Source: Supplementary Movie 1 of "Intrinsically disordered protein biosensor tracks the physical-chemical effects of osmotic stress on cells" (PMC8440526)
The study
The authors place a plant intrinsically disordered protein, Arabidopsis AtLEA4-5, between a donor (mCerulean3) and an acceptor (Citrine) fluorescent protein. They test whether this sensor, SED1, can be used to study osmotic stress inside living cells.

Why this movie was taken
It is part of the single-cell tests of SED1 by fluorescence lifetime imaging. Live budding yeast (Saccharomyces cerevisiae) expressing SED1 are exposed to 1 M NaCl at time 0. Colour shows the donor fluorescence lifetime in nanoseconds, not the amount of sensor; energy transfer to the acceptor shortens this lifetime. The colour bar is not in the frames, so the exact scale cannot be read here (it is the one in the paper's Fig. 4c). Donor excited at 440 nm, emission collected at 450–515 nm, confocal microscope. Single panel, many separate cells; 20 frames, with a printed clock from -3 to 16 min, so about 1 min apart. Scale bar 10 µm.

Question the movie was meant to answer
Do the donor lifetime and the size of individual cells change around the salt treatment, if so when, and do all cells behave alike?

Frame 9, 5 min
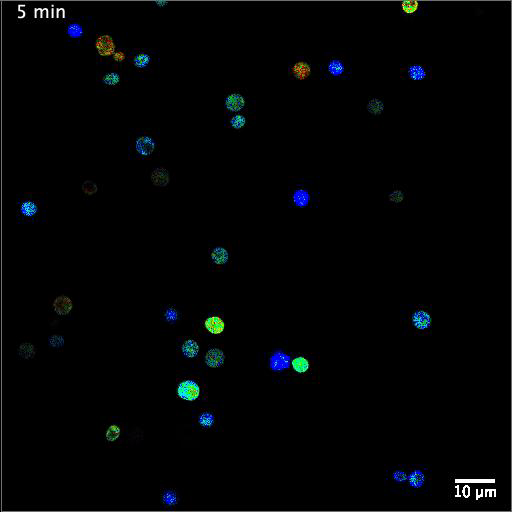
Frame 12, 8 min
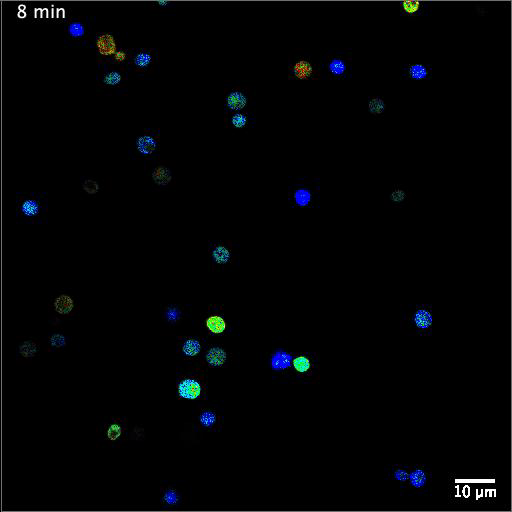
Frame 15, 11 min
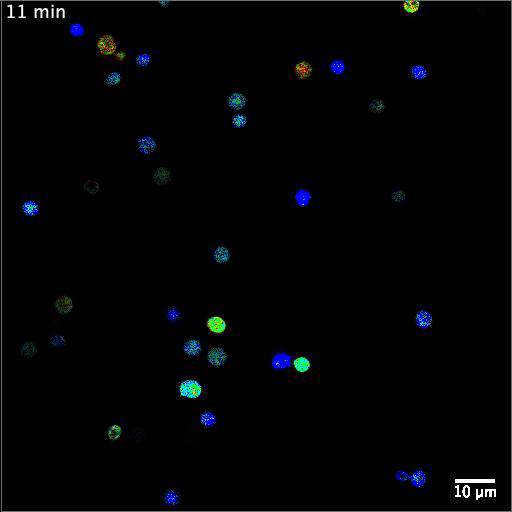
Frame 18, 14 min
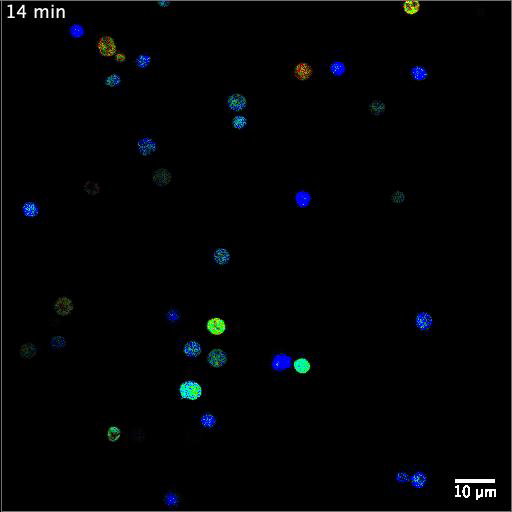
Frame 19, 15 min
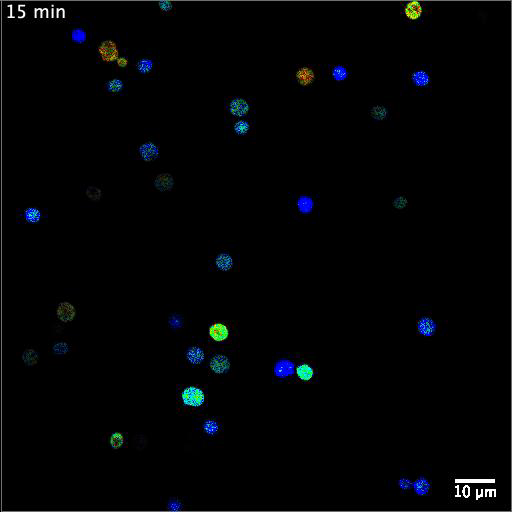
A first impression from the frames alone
A bright, strongly shrunken cell drifts part-way back toward its pre-salt lifetime while a cell with a similar baseline does not. Frames: both bright cells start near the same end of the lifetime range and shift with the population at 0-2 min. The touching small cell keeps shifting until about 8 min and then holds. The bright cell seems furthest shifted at about 3 min, then slowly regains pixels with pre-salt-like lifetime to 16 min, without visible re-swelling. Earlier notes recorded only its weak response despite about a fifth loss of width. This drift begins long before the shared last-frame reversal, so that late event does not explain it. Inference: the sensor partly relaxes in this cell without volume recovery, through ion or pH adjustment, gradual loss of working Citrine, or a returning long-lifetime compartment. If real, lifetime is not a simple readout of volume in single cells.

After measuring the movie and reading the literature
Apparent lifetime drift-back is not there
One salt-shocked yeast cell that seemed to drift back toward its pre-salt sensor reading shows no measurable return from about 3 to 15 minutes, and rises only in the last frame, when 16 of 18 other measurable cells rise too.

What could not be tested comes first: raw photon fits, acceptor images, z-stacks and other movies are unavailable. Everything below rests on one cell in one rendered movie.

The claim is that a bright yeast cell, after shrinking in 1 M NaCl, slowly regains its pre-salt donor lifetime between 3 and 16 min while staying small. 

I turned hue into lifetime with the paper's 2.6-3.6 ns bar and tracked cells through all 20 frames. The cell falls from 3.355 ns to 3.153 ns by 3 min, then averages 3.142 ns at 6-9 min, 3.152 at 10-14 min, and is 3.142 at 15 min. Its change over 3-15 min is +0.004 ns (95% CI -0.015 to +0.022). Median, weighted, core and edge values agree. An added 0.03 ns recovery is found in 96% of trials, 0.02 ns in 58%. So anything beyond about one seventh of the shift is unlikely; less is untested.

Some numbers lean the other way. All nine slopes are positive, and with the last frame included the long-lifetime pixel fraction is borderline (p=0.05). That frame is the issue: 16 of 18 other measurable cells rise there too, and the field is displaced around then. Its cause is untested.

The comparison is partly right. The small touching cell starts at 3.354 ns and keeps shortening over 3-15 min, as do 19 of 19 other responding cells, itself included. Against them, a flat cell may look as if it is returning; that is inference. What does set this cell apart is its weak, early-settling response.

The source paper shows this cell in Fig. 4h. The highest trace of Fig. 4f, flat near 0.945-0.95, fits it best of the tracked cells (RMS 0.005 against 0.025). The match is by eye and by level: fine minute-to-minute correlation is modest (0.59 to 15 min, 0.26 to 16 min), and the plot lacks the movie's final rise. Supplementary Fig. 7 already shows that area change hardly predicts lifetime change, so the broader lesson is reported.

Why the cell responds weakly (about 6%, with area at about 0.61) is open. A shortage of working acceptor would fit: donor-only cells also shift colour in 1 M NaCl and dimmer acceptor goes with longer lifetime. Its baseline below the donor-only 3.62 ns speaks against a complete lack.

Verdict: drift not confirmed, and the interpretation built on it is not supported. The nearest opened paper is the source itself; nothing new remains.

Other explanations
1. Real slow sensor relaxation without re-swelling: no significant slope in any of nine windows; possible only at under about 0.03 ns; probability 0.05.
2. Citrine bleaching: predicts rising lifetimes, but 19 of 19 other responders fall over 3-15 min and this cell is flat. Unlikely; acceptor never imaged in this movie, so not directly tested.
3. Long-lifetime compartment entering focus: a small dark centre is seen in late frames, but core change over 3-15 min is +0.007 ns, CI spanning zero. Could add to the impression; no z-stack to test it.
4. Shared last-frame event: real in the movie, 16 of 18 other cells, with the field displaced at 15-16 min. Cause untested. The Fig. 4f traces show no such common rise at 16 min, so movie and plot disagree there; rendering, focus or photon count is likelier than biology (inference).
Separate and untested: why this cell responds weakly. Little working acceptor is plausible: donor-only cells also go from orange/red to green in 1 M NaCl, and lifetime is longer where acceptor is dimmer. Against: baseline 3.35 ns lies below the reported donor-only 3.62 ns.

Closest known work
Nearest: PMC8440526 (source, opened): same movie, single-cell traces, weak area/lifetime coupling already stated; no drift-back.
PMC10363123 (opened, passages): eGFP lifetime drops then recovers after 290 mM NaCl in N2a cells; a real recovery, but mammalian, faster, and not SED1.
PMC6482933 (opened, passages): E. coli FRET crowding readout decouples from volume during adaptation; hours, other organism and sensor.
PMC7556870, PMC7612257 (not opened, search results only): yeast crowding sensors in ageing and division.
Nothing is left as new.

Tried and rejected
Nine time windows, none significant. Mean, median, weighted, core, edge, bright-pixel and long-lifetime-pixel versions: none significant over 3-15 or 4-15 min; pixels above 3.2 ns borderline only with the last frame (p=0.05). Added-drift positive control; it shuffles residuals, so assumes they are independent (lag-1 correlation -0.26). Field displacement. A first tracking run lost most cells through wrong seeds and was redone; one edge cell could not be tracked. Three cells at the blue end of the scale were left out of the last-frame count; they remain in the 19 of 19 shortening count, where clipping makes their slopes unreliable in size. Two non-shortening cells (orange, tl108) hardly respond to salt at all and were not counted as responders.

